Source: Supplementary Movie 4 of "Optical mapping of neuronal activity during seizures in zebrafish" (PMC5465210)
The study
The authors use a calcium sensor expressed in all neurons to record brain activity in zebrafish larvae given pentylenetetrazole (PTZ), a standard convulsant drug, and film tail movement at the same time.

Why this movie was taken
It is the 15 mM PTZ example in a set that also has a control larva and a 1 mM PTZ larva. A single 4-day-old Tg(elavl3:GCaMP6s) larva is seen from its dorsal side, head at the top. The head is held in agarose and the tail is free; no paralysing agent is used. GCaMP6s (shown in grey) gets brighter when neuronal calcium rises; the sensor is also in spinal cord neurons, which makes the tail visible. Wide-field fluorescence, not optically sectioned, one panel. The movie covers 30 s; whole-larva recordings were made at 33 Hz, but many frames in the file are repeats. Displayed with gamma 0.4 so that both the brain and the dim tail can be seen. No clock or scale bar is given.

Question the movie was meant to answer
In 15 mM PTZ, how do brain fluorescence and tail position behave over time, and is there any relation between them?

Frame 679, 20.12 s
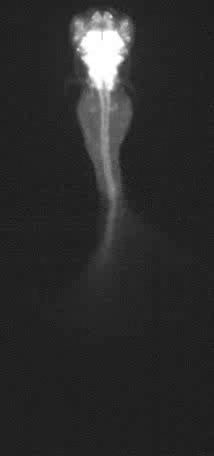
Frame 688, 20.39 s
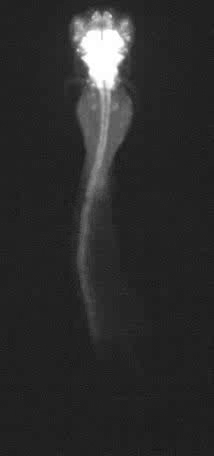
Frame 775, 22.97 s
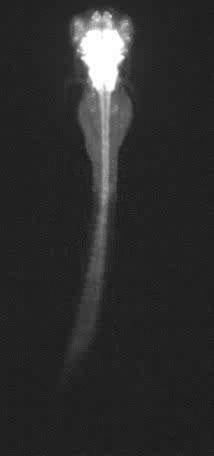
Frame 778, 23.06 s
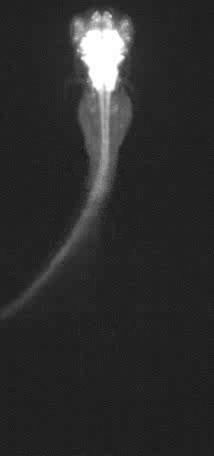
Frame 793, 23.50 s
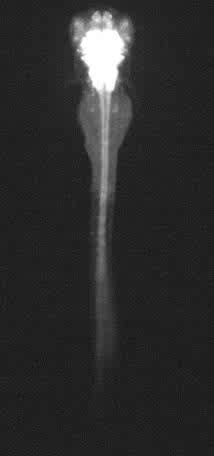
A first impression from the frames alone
Second step of cord calcium ten seconds into the seizure, with slow, smooth, one-sided tail posture. Seen in frames: after being nearly steady, the cord stripes brighten by about a third between about 20.5 and 22.2 s, and the last unsaturated hindbrain fills. Over about 20.6–21.8 s the tail carries a sharply outlined bend to one side instead of blurred beats. Cord calcium rises while rhythmic movement slows, the reverse of simple coupling. Inference: this may be a tonic-like phase, a second wave of spinal recruitment, or calcium loading by depolarised neurons that no longer fire rhythmically.

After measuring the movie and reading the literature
Late spinal calcium rise during one-sided tail posture
In one seizure of one zebrafish larva, calcium in the front part of the spinal cord rose by about a third while the middle of the tail stayed to one side instead of beating from side to side; why this happened was not tested.

What cannot be settled comes first. No electrical recording, paralysed trunk or calcium-insensitive reporter is available, so the cause is untested, and the event is fully resolved in one seizure of one larva.

In that seizure the spinal cord shows as two bright stripes because its neurons carry the calcium sensor. After undoing the display gamma, the rostral cord brightens by 34-36% between 20 and 22 s. The trunk flanks hardly change and both stripes rise alike. The cord stays bright when the tail lies straight at 26 s, which makes a posture artefact unlikely, though a focus contribution is not excluded.

The tail changes too. In 42 of 42 sampled frames from 20.2 to 22.7 s the mid-tail stays left of the midline, whereas in three earlier bursts it crosses about five times a second. But the movement is not slow and smooth: frames are smeared, the tip reaches the right early in the interval, and the tail changes as much per frame as before. Two of those earlier bursts already leaned left.

The first reader's account needs three further corrections. This is the third calcium rise, not the second. The cord was climbing from 16 to 20 s. And the caudal trunk reaches half of its rise by about 20.1-20.6 s, as the one-sided interval is only starting, so the match between calcium and posture is good only rostrally.

Is calcium uncoupled from movement? Perhaps in part. A leaky integrator of tail movement accounts for the 16-18 s rise but for about a fifth of the late rostral rise, and 40% further back. A nonlinear sensor following the strong 18-20 s burst could still explain the rest. Depolarisation block fits poorly because alternating swings return while calcium is at plateau. I narrowly prefer a brief tonic-like interval with drive to both sides of the cord; that is inference.

Repeats are unclear. In Movie 1, two of five large events have a late rostral jump, and the viewed frames show a one-sided bend, but one early jump elsewhere is as large and sampling is every 1.75 s. At 1 mM PTZ the cord rises by at most 2.5%.

The source's Fig. 3 plots brain regions and tail, not the cord, though Fig. 3c shows one-sided deflections; Figs 4 and 5 were not opened. The nearest paper, PMC9139036, includes the cord in ictal recordings but, in the passages read, no stages tied to posture. This is a modest new case of a familiar idea.

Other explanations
1) Lagged coupling: slow GCaMP6s, with supralinear response, following the 18-20.2 s burst; about 37%. For: cord slope correlates best with movement at lags of 0-0.6 s; caudal rows start during the burst. Against: the linear version underpredicts 2.5-7 fold; nonlinearity and aliased beats were not modelled. 
2) Optical (roll, focus, sharper stripes in a stiller trunk, scatter from the saturated brain); about 10%. Against: flat flanks and background, both stripes, persistence at 26 s, small halo change (37.4 -> 38.0). 
3) Depolarisation block or loading without firing; about 6%. Against: alternating swings return at 22.7-24.3 s (5 crossings/s) at plateau calcium. 
4) Caudal-to-rostral spread: half-times run that way but ramp and bending confound them; about 2%.

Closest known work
Nearest: PMC9139036 (opened, passages). Same: 15 mM PTZ, GCaMP6s, spinal cord region included; ictal peaks last 21.2 s (median), and cord rise time differs from tectum. Different: no stages within one event and no match to tail posture in the passages read. What is left as new: one example of a late rostral-cord rise during a non-alternating tail interval.
PMC6424556 (opened, passages): PTZ ictal events synchronous over brain regions including hindbrain, in agar; no cord stage found. 
PMC12141442 (opened, passages): free-swimming convulsions with large right-left bends then posture loss, suggested as a larval tonic-clonic form; no cord calcium in the passages read. 
PMC5465210: source, opened. 
PMC9514119 (not opened, abstract opening only): calcium transients with circular swimming.

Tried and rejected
Matching Movie 4 to Movie 1 by tail shape gave no clear match (best overlap 0.50, many at 0.48), so independence of the events is unknown. Left-right calcium asymmetry matching the bend: not found (ratio 1.02-1.05 at the step; up to 1.10 at 24 s). A travelling wave: confounded. Brain timing at the step: unreadable because of saturation (saturated pixels 1398 -> 1558). Seven literature searches returned no match; this is a limited search of titles and abstracts.

